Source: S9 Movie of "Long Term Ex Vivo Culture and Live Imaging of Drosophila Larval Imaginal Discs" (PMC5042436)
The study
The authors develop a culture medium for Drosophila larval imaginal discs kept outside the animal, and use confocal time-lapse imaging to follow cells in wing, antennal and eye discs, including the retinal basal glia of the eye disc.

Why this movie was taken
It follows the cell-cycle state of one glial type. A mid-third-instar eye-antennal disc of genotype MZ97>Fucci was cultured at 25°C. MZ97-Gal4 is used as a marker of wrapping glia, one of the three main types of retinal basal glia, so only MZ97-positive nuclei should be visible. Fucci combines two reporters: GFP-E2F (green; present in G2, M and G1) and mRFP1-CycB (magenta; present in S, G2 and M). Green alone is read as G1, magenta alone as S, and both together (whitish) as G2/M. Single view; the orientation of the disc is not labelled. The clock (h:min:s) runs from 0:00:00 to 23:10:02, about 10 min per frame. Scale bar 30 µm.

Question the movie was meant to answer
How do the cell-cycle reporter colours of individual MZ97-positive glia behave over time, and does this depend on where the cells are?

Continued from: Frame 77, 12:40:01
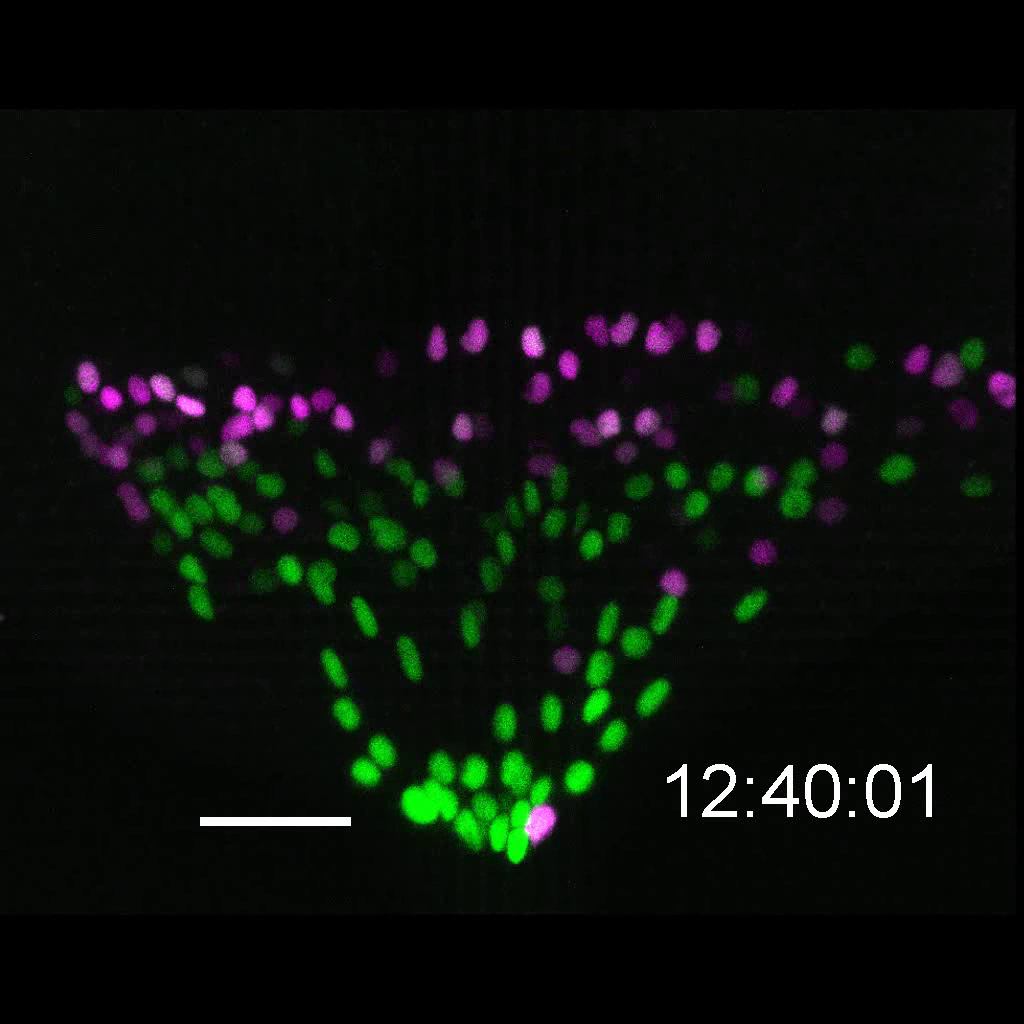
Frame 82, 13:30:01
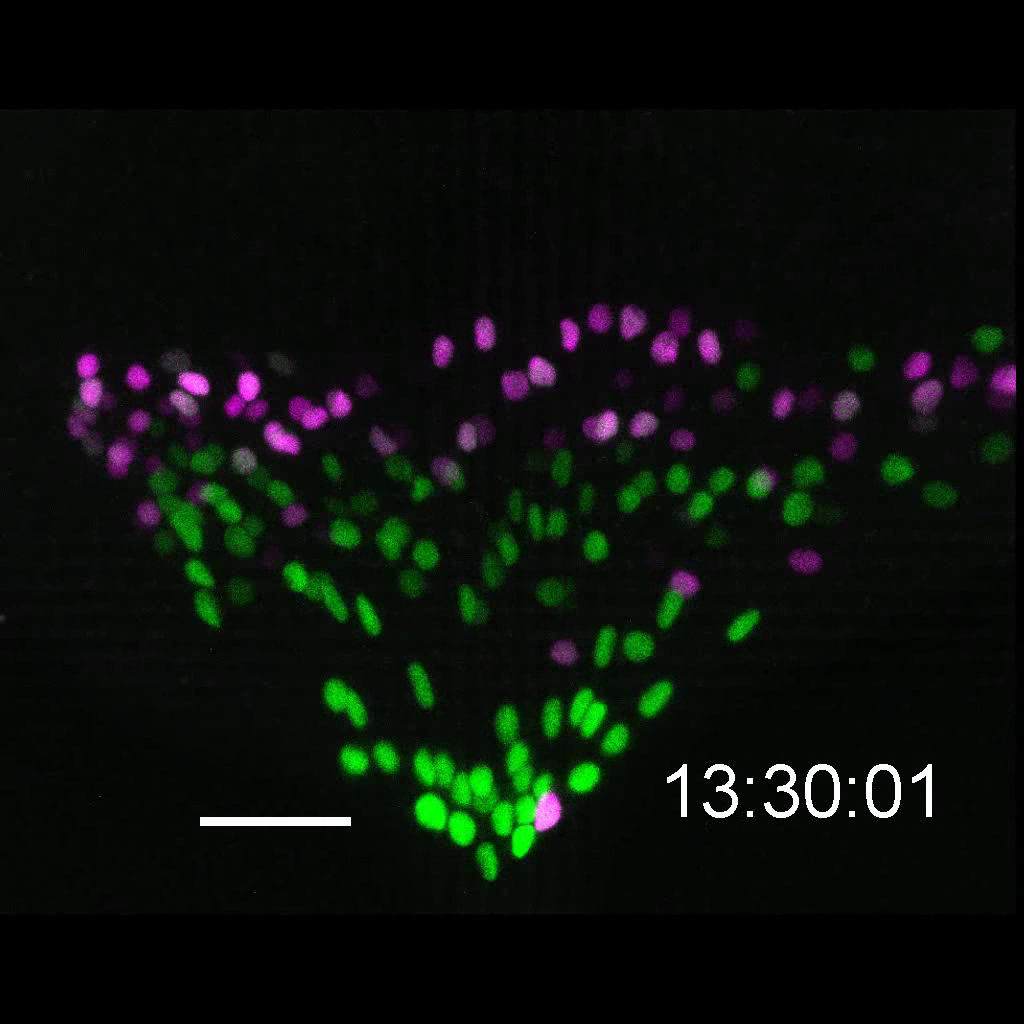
Wrapping glia behind the middle of the front are leaving the CycB-positive state. Two weakly labelled nuclei there lose CycB between about 12:50 and 13:20, almost in place, and are left dimly E2F-positive; each stays a single nucleus, so they probably become G1-like without dividing. Just behind one lateral end, a double-positive nucleus shifts toward E2F. At the leading row, two CycB-positive neighbours move oppositely, one about 6 µm forward and the other about 6 µm back, mainly after 13:10, without losing CycB.

The G1-like glia at the presumed stalk remain motile: the cluster loosens, and by 13:00 one E2F-only nucleus sits about 7 µm beyond its former tip, away from the disc. It probably moved out along the stalk, though arrival from another depth is possible. The neighbouring CycB-positive cell shifts about 3 µm toward the disc and still does not divide.

On both flanks, separate E2F-only nuclei come together from about 12:50 and lie side by side at 13:30. On one flank the leader first backs up to meet its follower. Close G1-like pairs therefore arise by meeting. A CycB-positive flank cell moves roughly 9 µm outward in steps.

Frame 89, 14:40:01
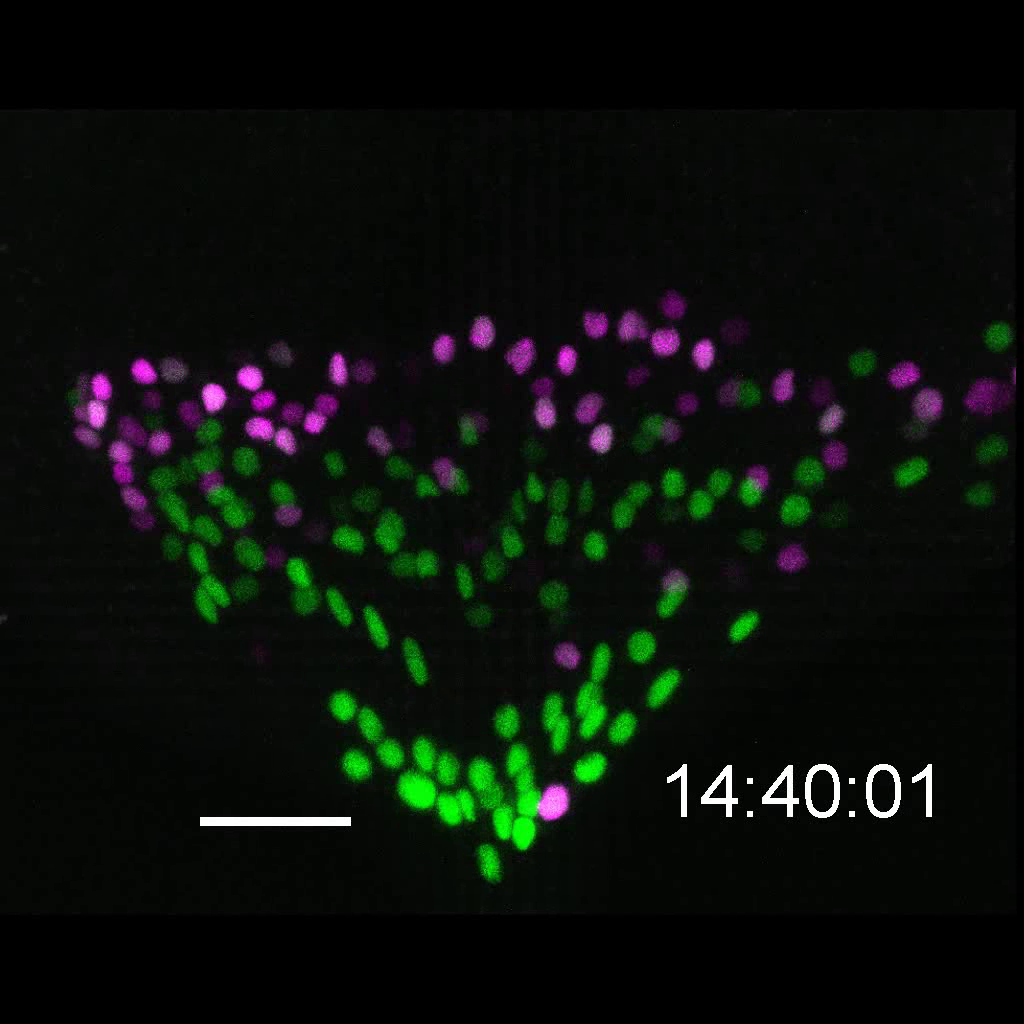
More wrapping glia just behind the front lose CycB and become G1-like. At one lateral end, the double-positive (G2/M) nucleus that had begun to shift becomes E2F-only in place by about 14:00, and a second, nearer the margin, changes within about 20–30 minutes. Near the middle, two more follow between 14:00 and 14:30. Each of these two has a CycB-positive nucleus beside it that was already separate beforehand, so the change is a real loss of CycB rather than overlapping cells parting. All four remain single nuclei, which argues against division.

The CycB-positive front keeps rearranging. In the middle, two touching nuclei part: one advances about 6 µm to the leading edge, the other drops about 8 µm, both retaining CycB. At one lateral end, CycB-positive cells string out along the margin.

On one flank, the E2F-only pair separates after 14:00, supporting a meeting. Just behind, a leader retreats steadily by 5 µm as its follower advances 3 µm, so stalkward travel remains reversible. A midfield CycB-positive nucleus appears more mixed, from E2F gain or overlap; the stalk cell still has not divided.

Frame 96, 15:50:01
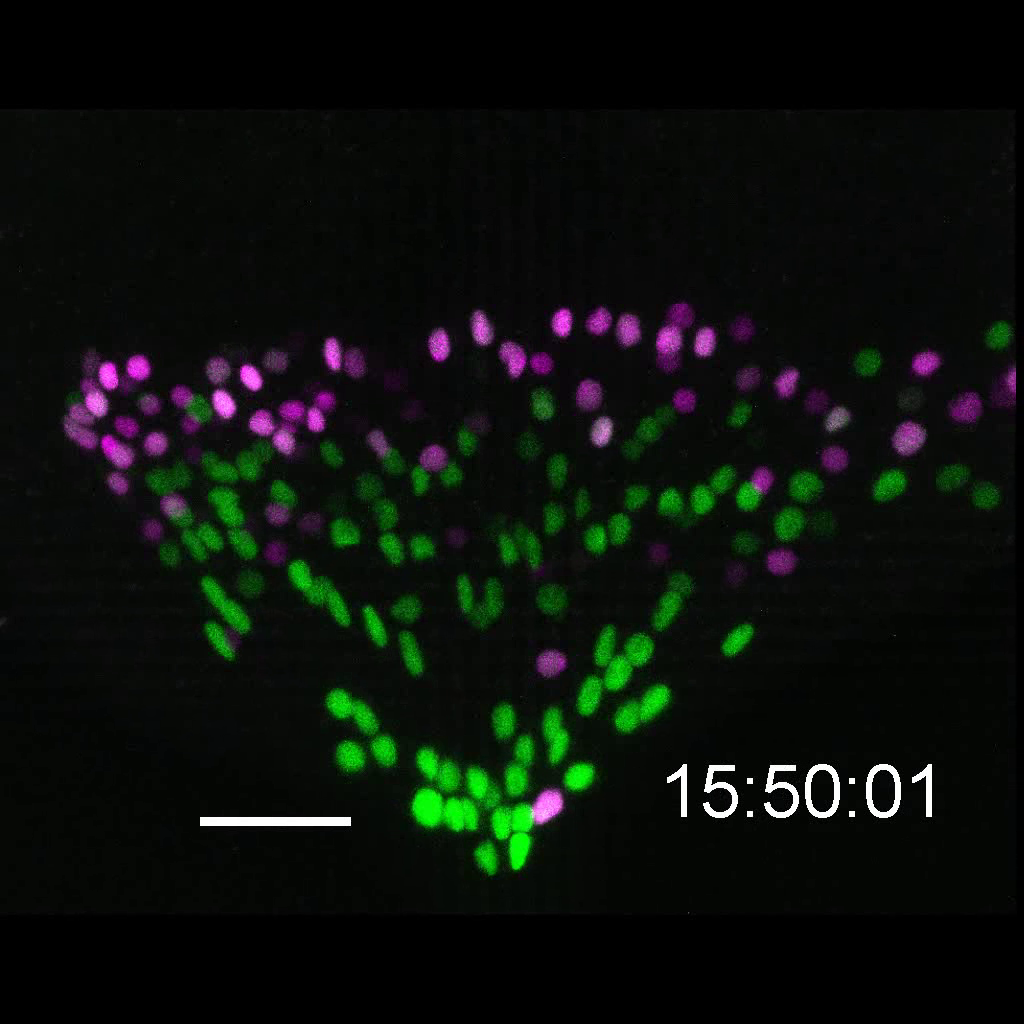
Wrapping glia are still leaving the CycB-positive state, now well behind the front as well as near it. A double-positive (G2/M) nucleus on one flank becomes E2F-only within about 20–30 minutes while barely moving. Just behind the middle of the front, another loses CycB mainly between 15:20 and 15:50, staying a single compact nucleus as its signal changes. APC/C activation could explain both losses; no mitosis or sister cell is seen. Elsewhere in midfield, an apparently mixed nucleus separates into CycB-positive and E2F-only neighbours, so overlap accounts for some mixed signals.

The front keeps advancing locally: one middle CycB-positive nucleus moves about 7 µm into the leading row, mostly by 15:20.

At the presumed stalk, a bright E2F-only nucleus elongates and slides about 4 µm outward beside the earlier leader. This makes exit from the cluster more plausible for that first cell too. Traffic remains two-way: on the adjoining flank, G1-like nuclei back several µm into the disc, while a neighbouring follower closes on its leader. The stalk CycB-positive cell remains undivided.

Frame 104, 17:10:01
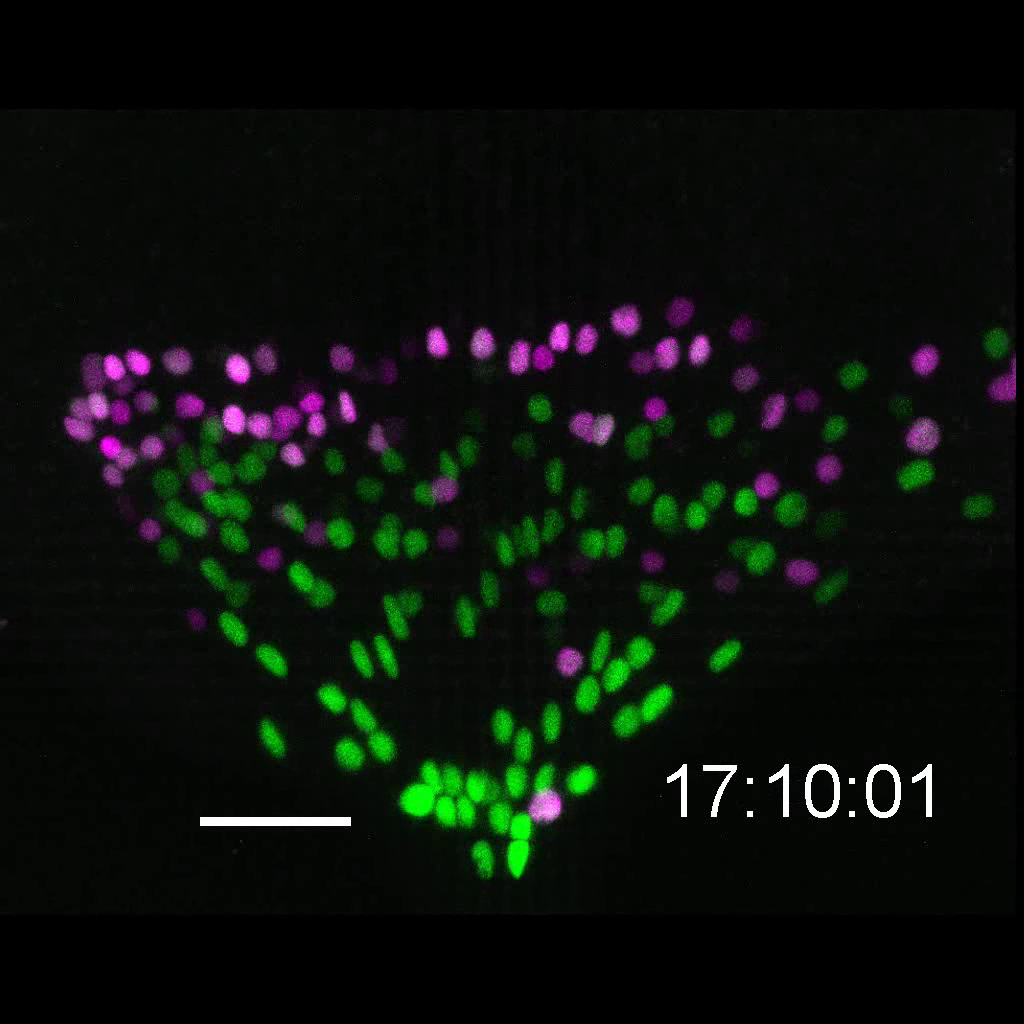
The E2F-only wrapping glia behind the front mostly move stalkward, but as individuals rather than in a fixed order. On one flank a slender G1-like nucleus breaks from its file and runs about 22 µm, nearly all between 16:00 and 16:40, then stops, while the two behind follow by roughly 12 and 8 µm. In a neighbouring file, the leader advances until 16:30, then retreats about 8 µm as the rearmost nucleus travels some 16 µm and passes it. This burst-and-pause movement suggests each cell responds locally, perhaps to axons or contacts. A dim CycB-positive nucleus beside the fast runner instead moves about 8 µm outward.

At the opposite lateral end, a double-positive (G2/M) nucleus becomes E2F-only nearly in place between about 16:10 and 16:50. It stays single throughout, consistent with APC/C activation and entry into a G1-like state without division. A midfield CycB-positive nucleus drops back about 6 µm and only looks mixed while crossing an E2F-only neighbour, so overlap explains that signal.

The CycB-positive front shows little net advance, and the stalk CycB cell rounds again without dividing.

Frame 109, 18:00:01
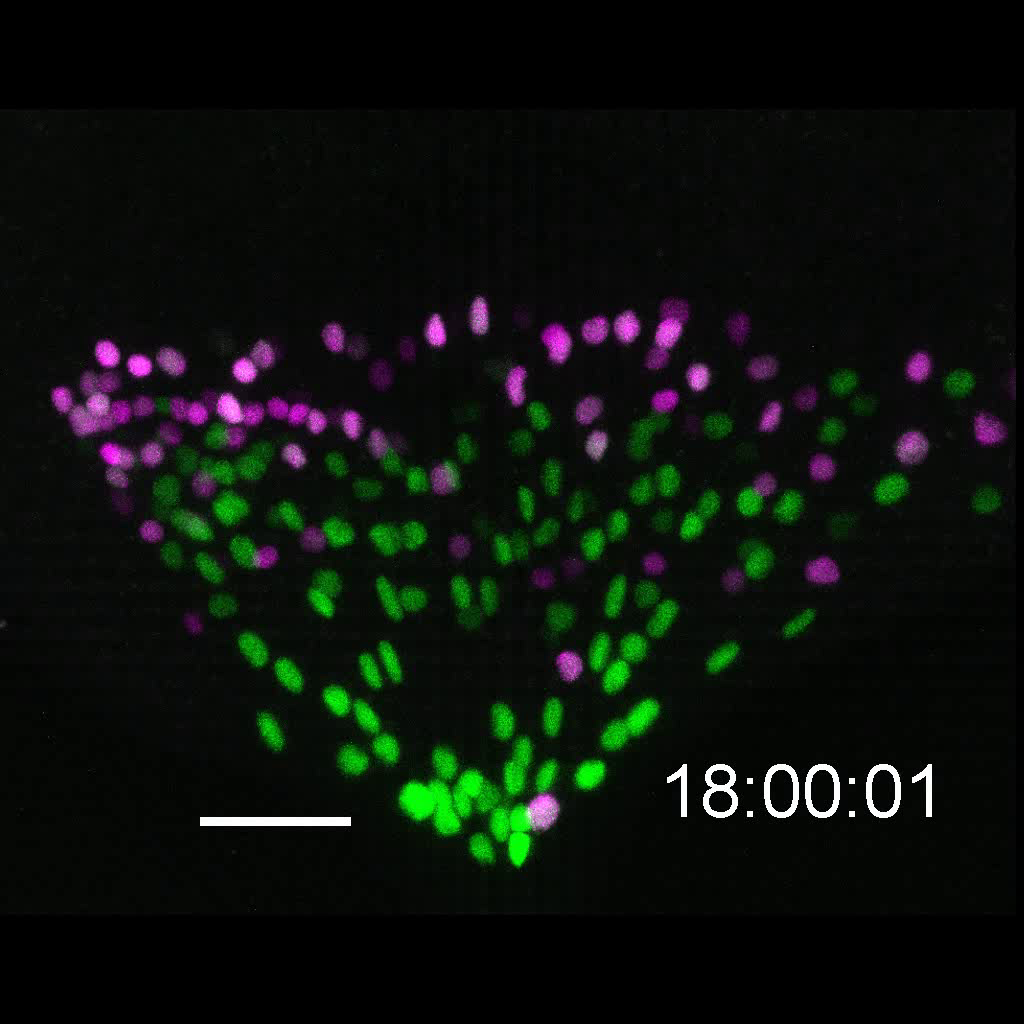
The wrapping glia are rearranging more than changing cycle state, so position and phase stay loosely coupled. At the middle of the front, one CycB-positive nucleus advances about 6 µm while its neighbour falls back nearly 6 µm, mostly by 17:30, without losing CycB. Just behind, a touching pair parts; the double-positive (G2/M) member keeps both reporters. At one lateral end, CycB-positive cells line up in a single row bordering the G1-like group, perhaps along a shared substrate. One mixed nucleus deeper on that side probably becomes E2F-only, without visible sisters.

Among G1-like cells, two slender nuclei in one file near the stalk retreat into the disc by about 11 and 9 µm, the first quite steadily, while a pair beside them moves 3–4 µm stalkward. Farther out, another runs about 10 µm stalkward by 17:30, then pauses. Opposite travel by neighbours argues against whole-tissue drift and favours cell-by-cell guidance. The stalk CycB-positive cell still has not divided.

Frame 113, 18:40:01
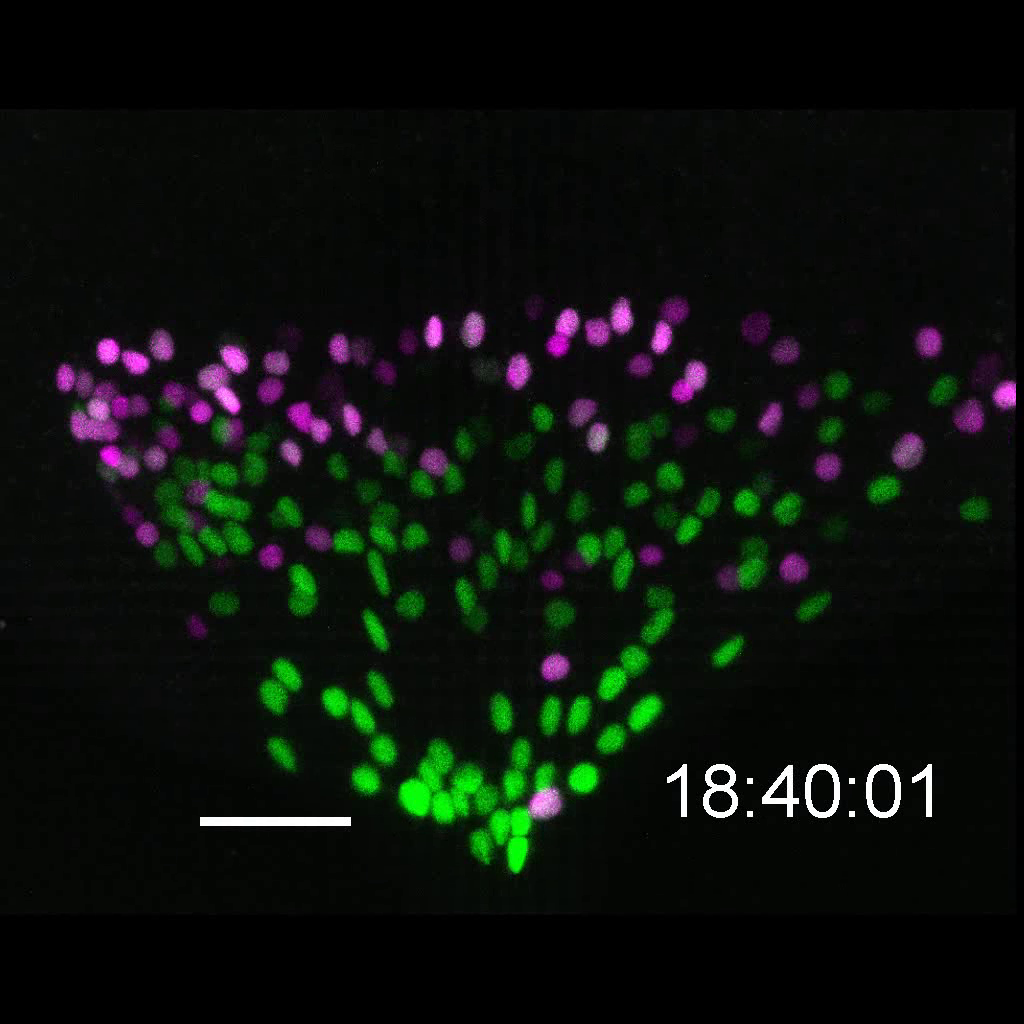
The wrapping glia mostly reshuffle, but one more leaves the CycB-positive state: behind the front toward one flank, a CycB-positive nucleus beside a bright E2F-only cell loses CycB between about 18:10 and 18:30 in place and is left weakly E2F-positive, without dividing. At one lateral end, the single row of CycB-positive cells buckles from about 18:20 and breaks up as some nuclei step several µm forward, so it was not a stable file. In the middle of the front, an elongated CycB-positive body resolves into two nuclei. They differ in E2F content and both keep CycB, favouring overlapping neighbours over a division. Behind it, a mixed nucleus also proves to be a CycB-positive cell over an E2F-only one.

At the opposite lateral end, a CycB-positive nucleus straddling the edge of the view moves in, so traffic across that edge can add to the front.

Among G1-like cells, an E2F-only follower on one flank travels about 10 µm stalkward, mostly after 18:20, and passes its nearly stationary leader. Nearby, a slender pair separates, one retreating about 7 µm into the disc and the other moving about 4 µm stalkward. The stalk CycB-positive cell remains undivided.

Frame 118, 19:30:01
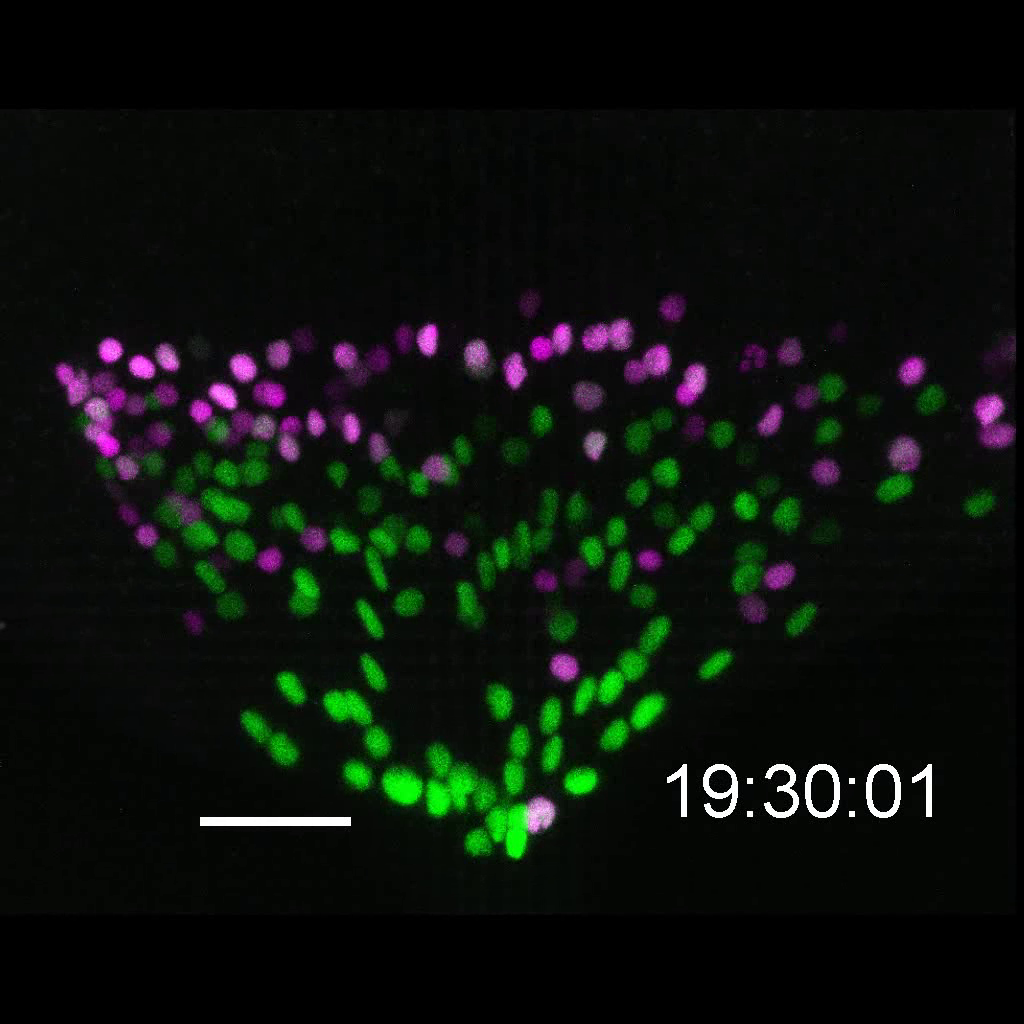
The leading row of wrapping glia falls back slightly while keeping CycB. In the middle of the front, several CycB-positive nuclei retreat about 3–5 µm, mainly after 19:00, so the front is not advancing steadily. One dim CycB-positive nucleus farther along drops back about 6 µm, is still whole at 19:20 and has broken into several compact dots by 19:30. Dividing disc cells with these reporters spread their signal evenly rather than into dots, so nuclear fragmentation in a dying cell is likelier than mitosis, though one time point cannot prove it.

At the adjoining lateral end, the nucleus that entered earlier moves fully into view and a CycB-positive neighbour shifts outward to meet it. Behind the opposite lateral end, a double-positive nucleus loses most of its CycB in place by 19:30 as a single nucleus, probably becoming G1-like.

G1-like cells swap contacts. On one flank a touching E2F-only pair parts by 19:00, one member travelling about 7 µm to join a cell nearer the stalk. Elsewhere two slender nuclei back up about 3 µm, and the outermost nucleus at the stalk retreats by a similar distance, so exit along the stalk is not one-way. Deep CycB-positive cells, including the stalk cell, remain undivided.

